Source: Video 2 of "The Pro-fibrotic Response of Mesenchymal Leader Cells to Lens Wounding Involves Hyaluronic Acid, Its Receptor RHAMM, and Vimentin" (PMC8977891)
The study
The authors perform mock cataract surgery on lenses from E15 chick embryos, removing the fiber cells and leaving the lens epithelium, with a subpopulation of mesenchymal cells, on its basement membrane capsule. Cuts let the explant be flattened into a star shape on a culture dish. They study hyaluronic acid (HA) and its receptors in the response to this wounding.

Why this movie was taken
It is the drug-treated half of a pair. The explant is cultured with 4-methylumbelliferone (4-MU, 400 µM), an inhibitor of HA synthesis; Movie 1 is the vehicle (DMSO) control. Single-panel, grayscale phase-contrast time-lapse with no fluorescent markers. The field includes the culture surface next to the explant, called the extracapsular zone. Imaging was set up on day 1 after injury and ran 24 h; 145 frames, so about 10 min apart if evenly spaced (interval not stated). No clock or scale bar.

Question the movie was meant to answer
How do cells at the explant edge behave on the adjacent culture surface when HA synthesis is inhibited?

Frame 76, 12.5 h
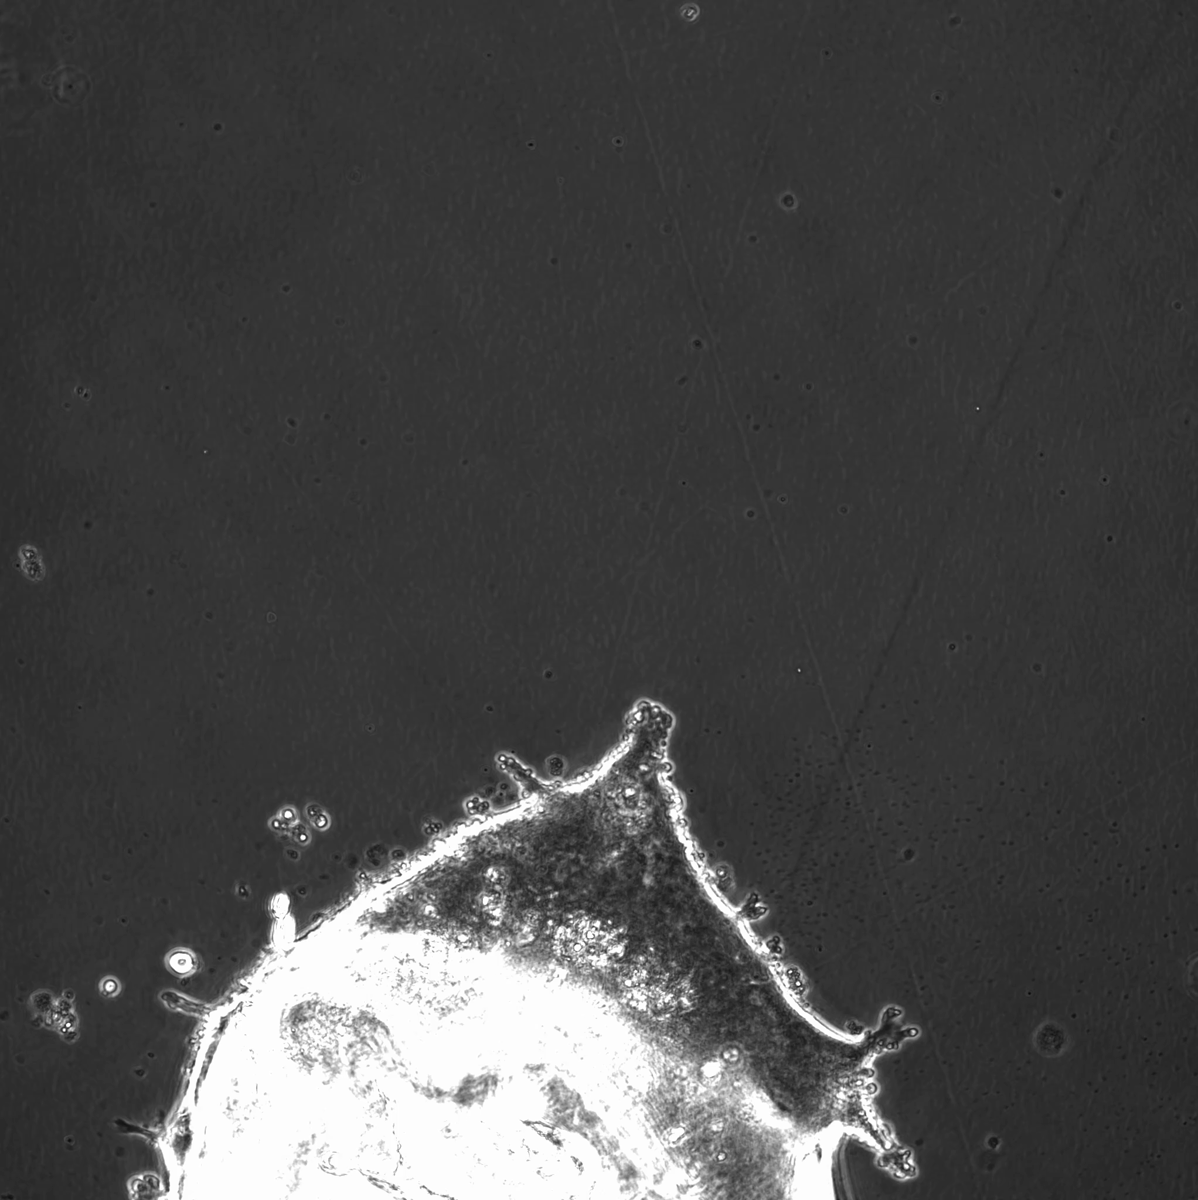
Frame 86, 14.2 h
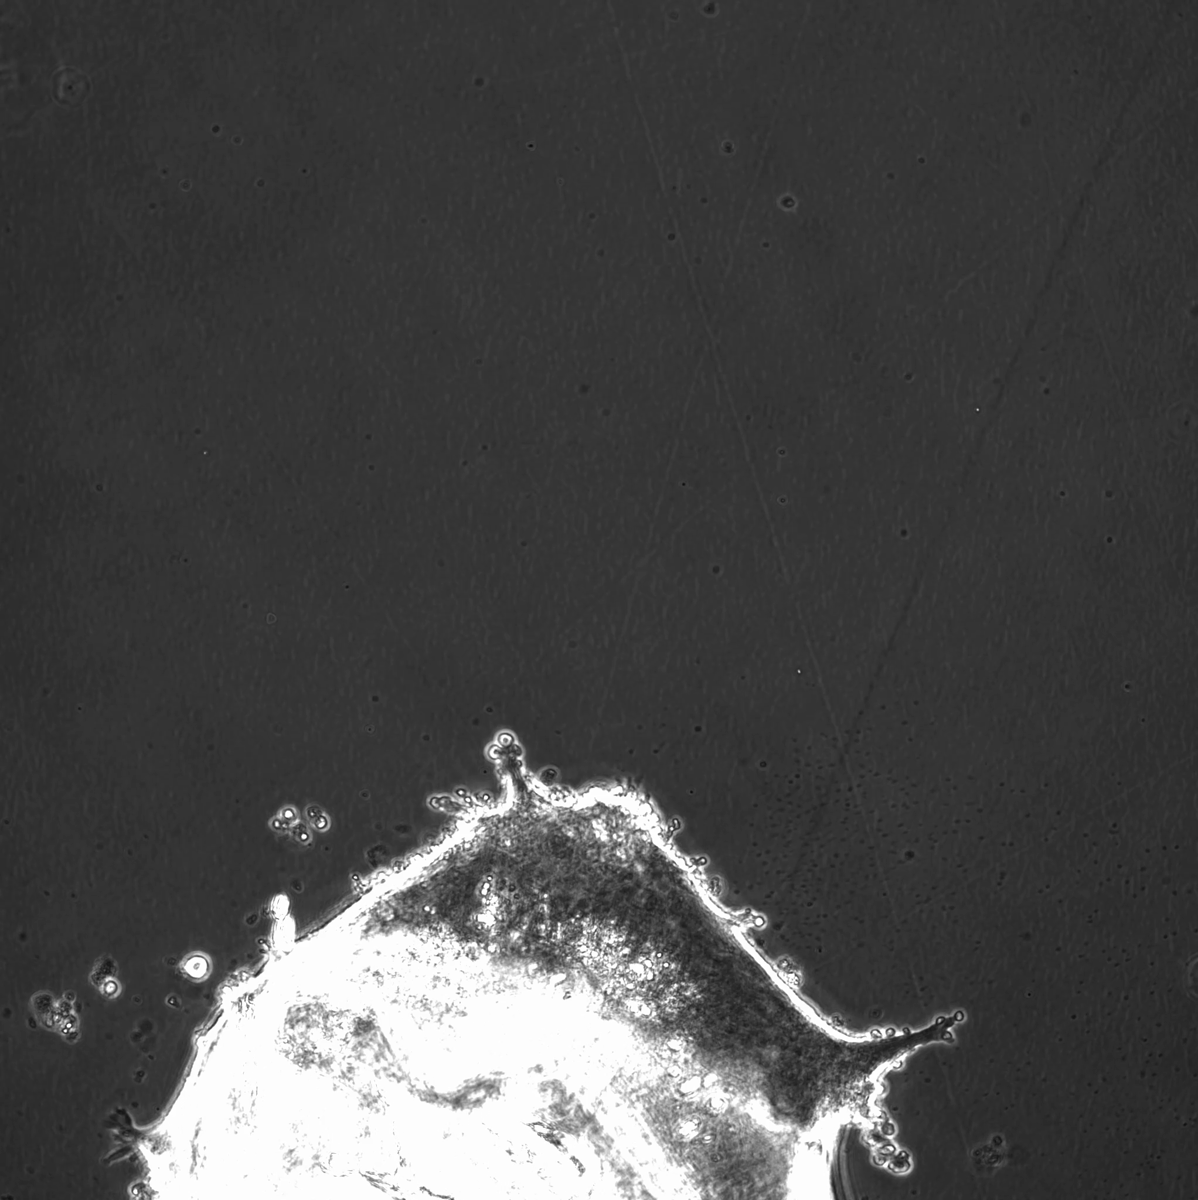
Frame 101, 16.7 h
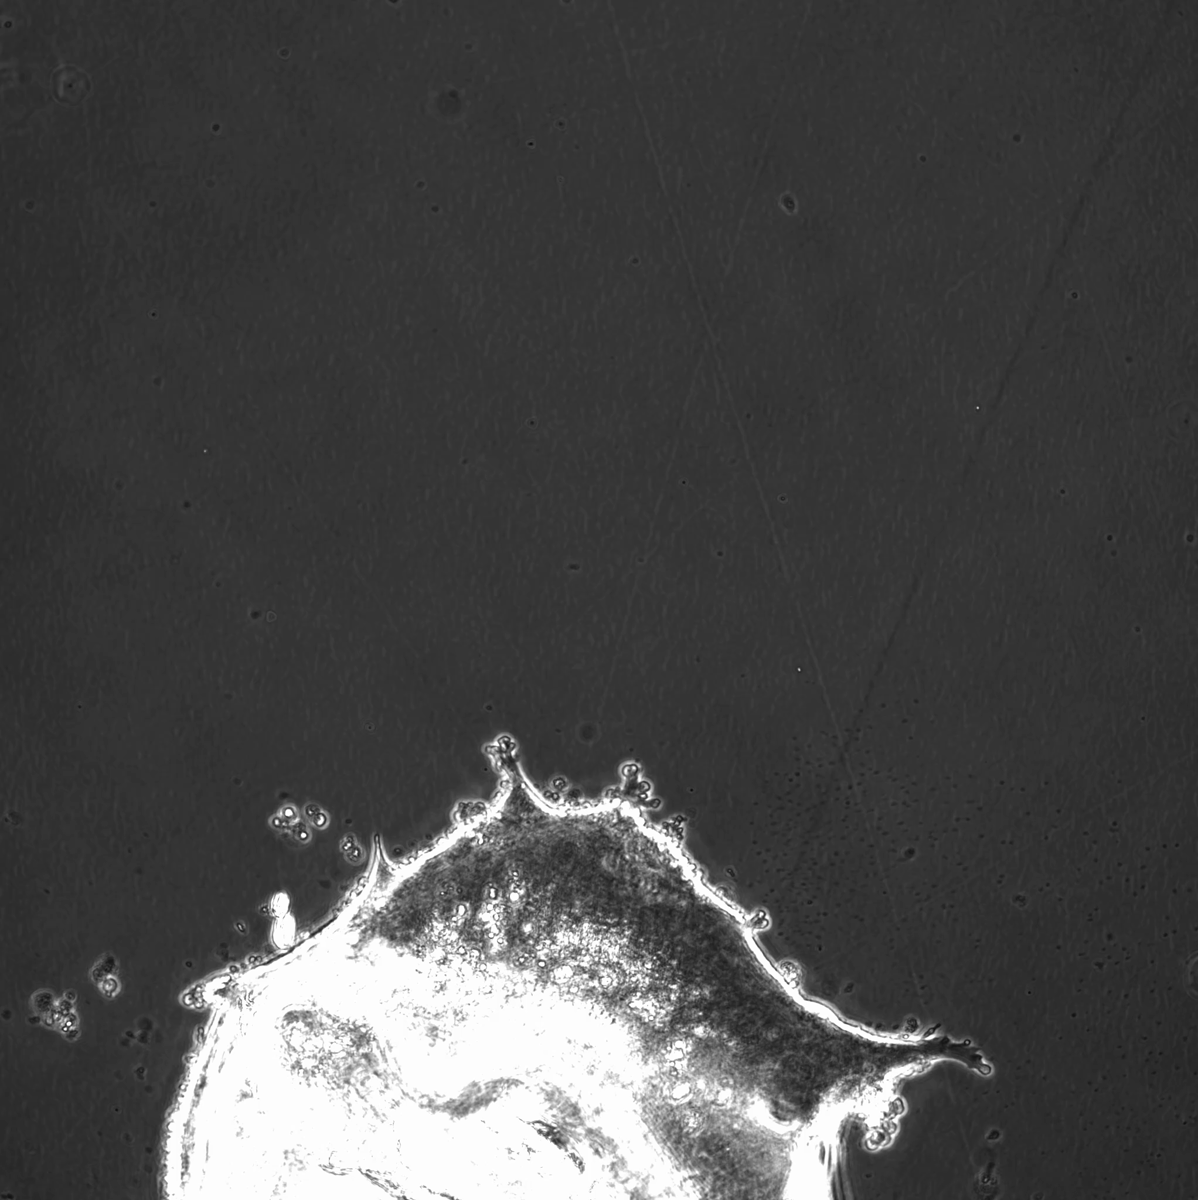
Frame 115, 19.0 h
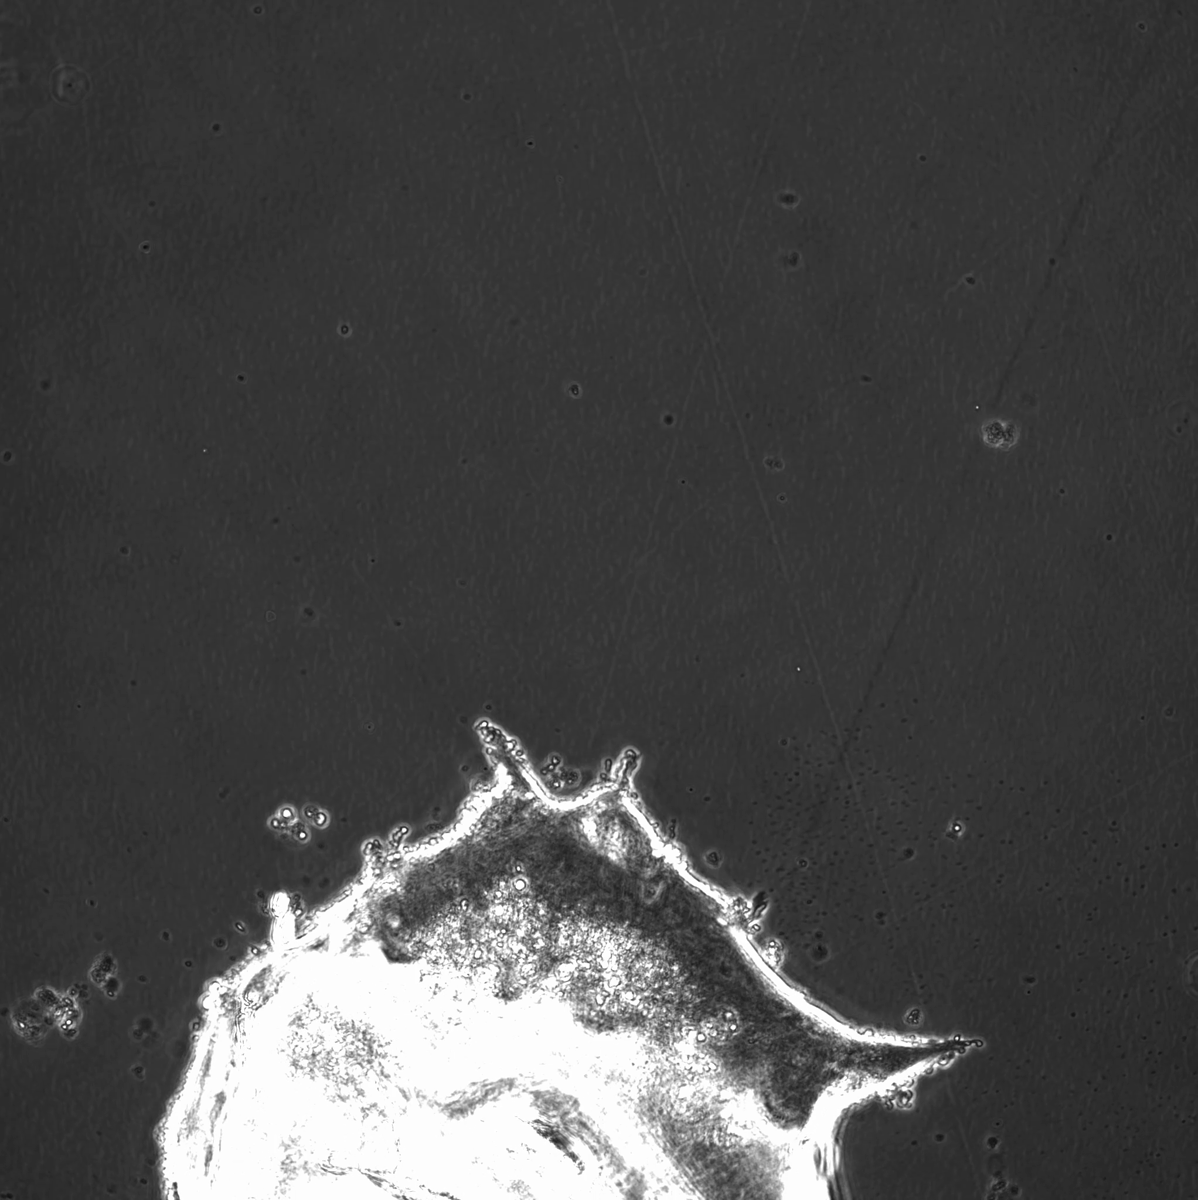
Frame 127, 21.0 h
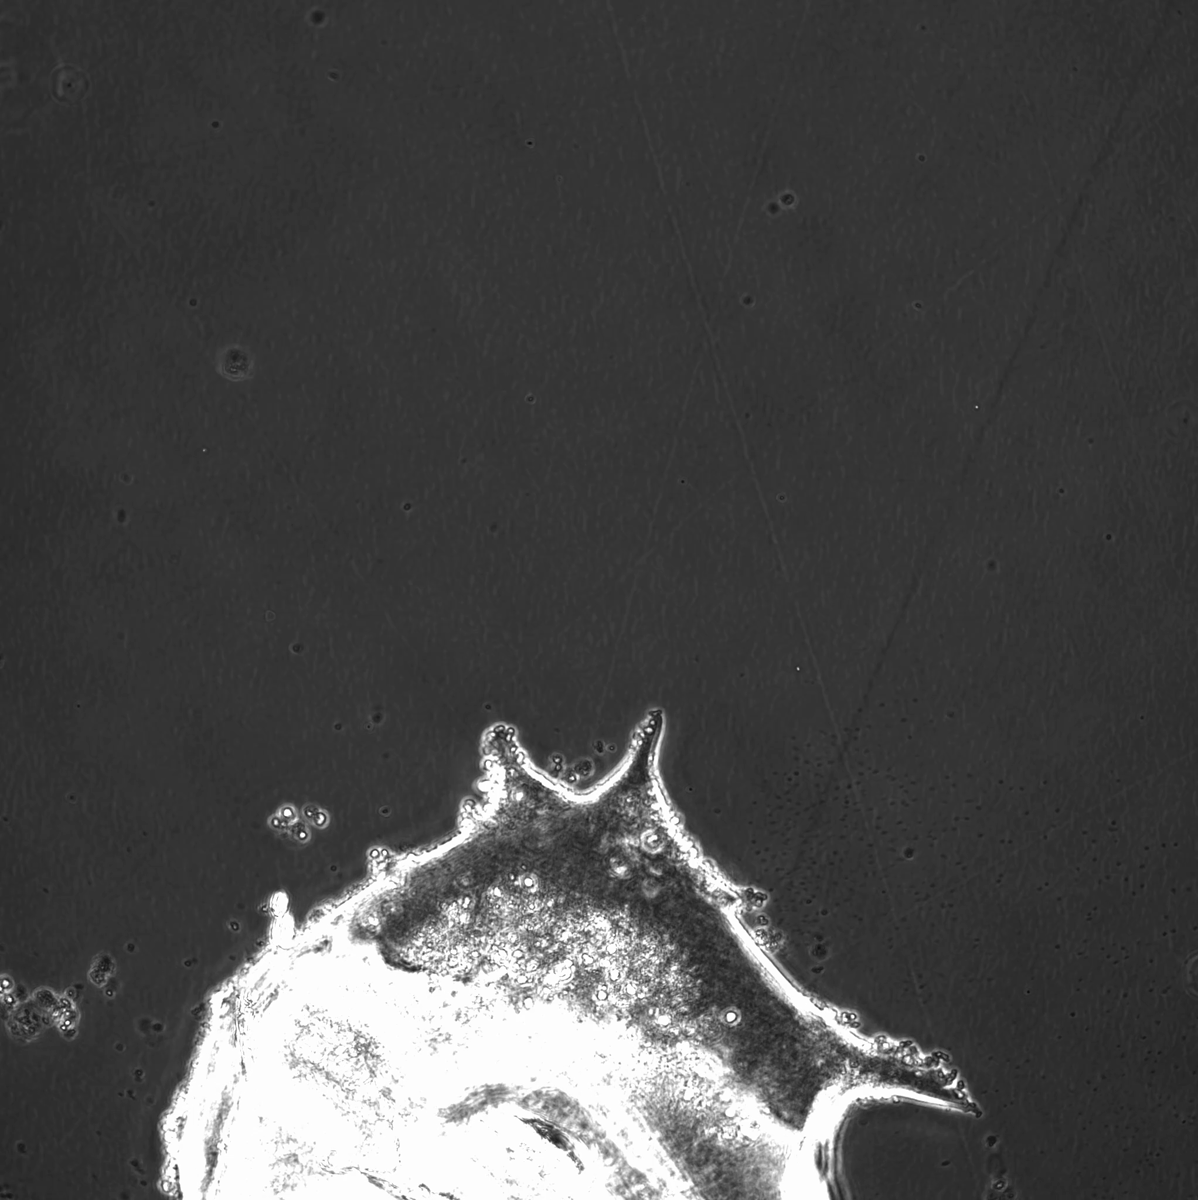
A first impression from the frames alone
One flank site keeps launching processes for over 12 h and finally becomes a shoulder. Seen: a branched process stands at this site at 11.5 h, a finger at 13.0 h, another at 14.3-15.0 h, a beaded stub from 15.7 to 17.7 h, and a beaded process from 18.5 h that broadens into a blunt, dark-edged shoulder by 24.0 h. All lie at nearly the same place, although the margin swings around them. The notes treat these as separate transient spikes. Inference: a resident leader cell or small mesenchymal group may be stationed there, retrying until neighbours follow. If so, 4-MU may delay leader outgrowth rather than abolish it, and the movie ends as a delayed attempt consolidates. A sticky spot on the dish is the main alternative.

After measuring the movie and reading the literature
One edge spot repeatedly pushes out and collapses
In one lens explant treated with a drug that blocks hyaluronan production, one small stretch of the tissue edge pushed out a process three times in about four hours, each time letting it shrink back to a beaded stub, then pushed out again from a spot about 17 pixels away and widened only in the last hour; an untreated explant also pulled back and re-extended a process, but far later and after a much longer advance.

What cannot be tested here comes first: the movie has no cell marker, no adhesion reporter, one explant and one relevant site. Cell identity, mechanism and dependence on the drug are therefore open.

The reader's observation itself holds. A narrow place on the right flank was nearly quiet for 11 h, then carried a process or its beaded remains almost continuously from frame 68 to the end. The first process forks, shrinks to beads, re-grows as a straight finger, shrinks and grows again: three peaks at frames 69-70, 79 and 90. A beaded stub stays for about three hours. At frame 114 it nearly vanishes; at 115-116 a fan rises from a rounded group just upslope. Its base widens only in the last hour.

Two corrections matter. Beads remain in both troughs between the first three peaks, so these look like one unit cycling, not independent births. The last phase has its root about 17 px away and may be another cell. Clustering depends on how events are merged (p 0.004 to 0.12), and events were picked after looking.

Several measurements go against the 'resident leader' reading. The site is slightly steadier relative to the dish (sd 7.4 px) than to the tissue (9.4 px), and only 6 of 10 large tissue steps were followed in direction, so a sticky spot stays possible, though no specific mark is visible. The shoulder is not a clean local gain: neighbouring flank also moves out, and the sheet area in the crop fell after the tip collapsed. Other stretches held a process for hours too.

The control weakens any claim of a drug effect. Its one followed process advanced about 430 px, then retracted about 100 px and partly re-extended. The difference is that it advanced far first and gained a broad base, while the drug-treated site stayed within about 50 px.

The most economical inference is that protrusions start at this site but fail to hold. Loss of FN-EDA and collagen I under 4-MU (Fig. 9) is compatible with this but was not tested here. The paper already says migration was 'greatly suppressed but did not block', and blunt peaks appear in its D3 drug images. Failed leader protrusions and protrusion-retraction cycles are known elsewhere. What remains is a single described case. Several control and 4-MU explants with labelled mesenchymal cells, on a uniform substrate and beyond 24 h, would decide it.

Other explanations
1. Sticky place on the dish, about 25%. For: processes began at f67-76 as the margin advanced over this stretch (mean -11 px at f67, +16 at f75); the site is slightly steadier in dish than in tissue coordinates. Against: the contrast-stretched dish before arrival (f16-45) shows no mark specific to the site among many similar dark dots. Invisible adhesive matter cannot be excluded. The tissue slid only about -6 to +10 px along the edge after f67, so the two accounts are hard to separate.

2. Separate cells by chance, about 15%. For: the f115 root is offset about 17 px; conservative p=0.12; other stretches hold a process for hours (s about 48, f29-48; s about 36, f87-99, weaker remnants later). Against: beads persist between the first three peaks.

3. Floating debris sticking to the edge, about 5%. Real for the clump at s about 220 and round bodies beside the site; it does not explain straight or forked processes that grow and collapse within 1-3 frames.

The shoulder may be passive: tip collapse at f130-131 and general outward shift of the flank.

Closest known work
Nearest, opened in passages: PMC6110746. In MDCK sheets followers elect leaders by pulling; protrusions forced by stretch retracted after about 60 min, attributed to existing leaders. Same: a would-be leader protrusion that fails. Differs: cell type, induced once, no HA inhibition.

- PMC8977891 (source, passages opened): same movie and drug; suppression of leader extension and migration, no cycling at one site in the passages seen.
- PMC10724141 (passages opened): states that mesenchymal cells typically show regular or irregular protrusion-retraction cycles; studied in A431 cells. Same kind of behaviour, single cells.
- PMC4167701 (passages opened): in fibroblasts, filopodial adhesions mature when the nearby lamellipodium cycles and pauses. Same idea of cycles before widening; seconds and micrometres.
- PMC9496593 (passages opened): same explant; p110alpha inhibition removes active-Rac-rich leader protrusions; fixed cultures in the passages seen.
- PMC3086868, PMC7409202: only abstract openings seen.

Left as new: three extension-collapse cycles at one root of a 4-MU lens edge, as a single description, n=1 site.

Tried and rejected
- Stage drift or splicing as cause: drift at most 3-4 px, no splice.
- Tissue-fixed versus dish-fixed by texture 45-75 px inside the edge: undecided (r=0.13; 6 of 10 large steps agree; sd 7.4 px in dish, 9.4 px relative to tissue). Single-point tracks were rejected because windows near the bright margin could lock onto it.
- Visible dish mark: none specific to the site.
- 'Launches for over 12 h by one resident': active about 12.8 h, but three full cycles fill only the first 4 h and the last root is shifted.
- 'Retraction only under the drug': rejected, the control process also retracts about 100 px and partly re-extends.
- 'Shoulder as a local gain': neighbouring flank also moves out, and flank-crop area fell from f130 to f145.
- Whole-frame area, f20 to f145: main 238,212 to 242,422 px, with a rise to 252,096 at f80; control 224,821 to 398,646. The control outline is unstable late, so only the direction is used.

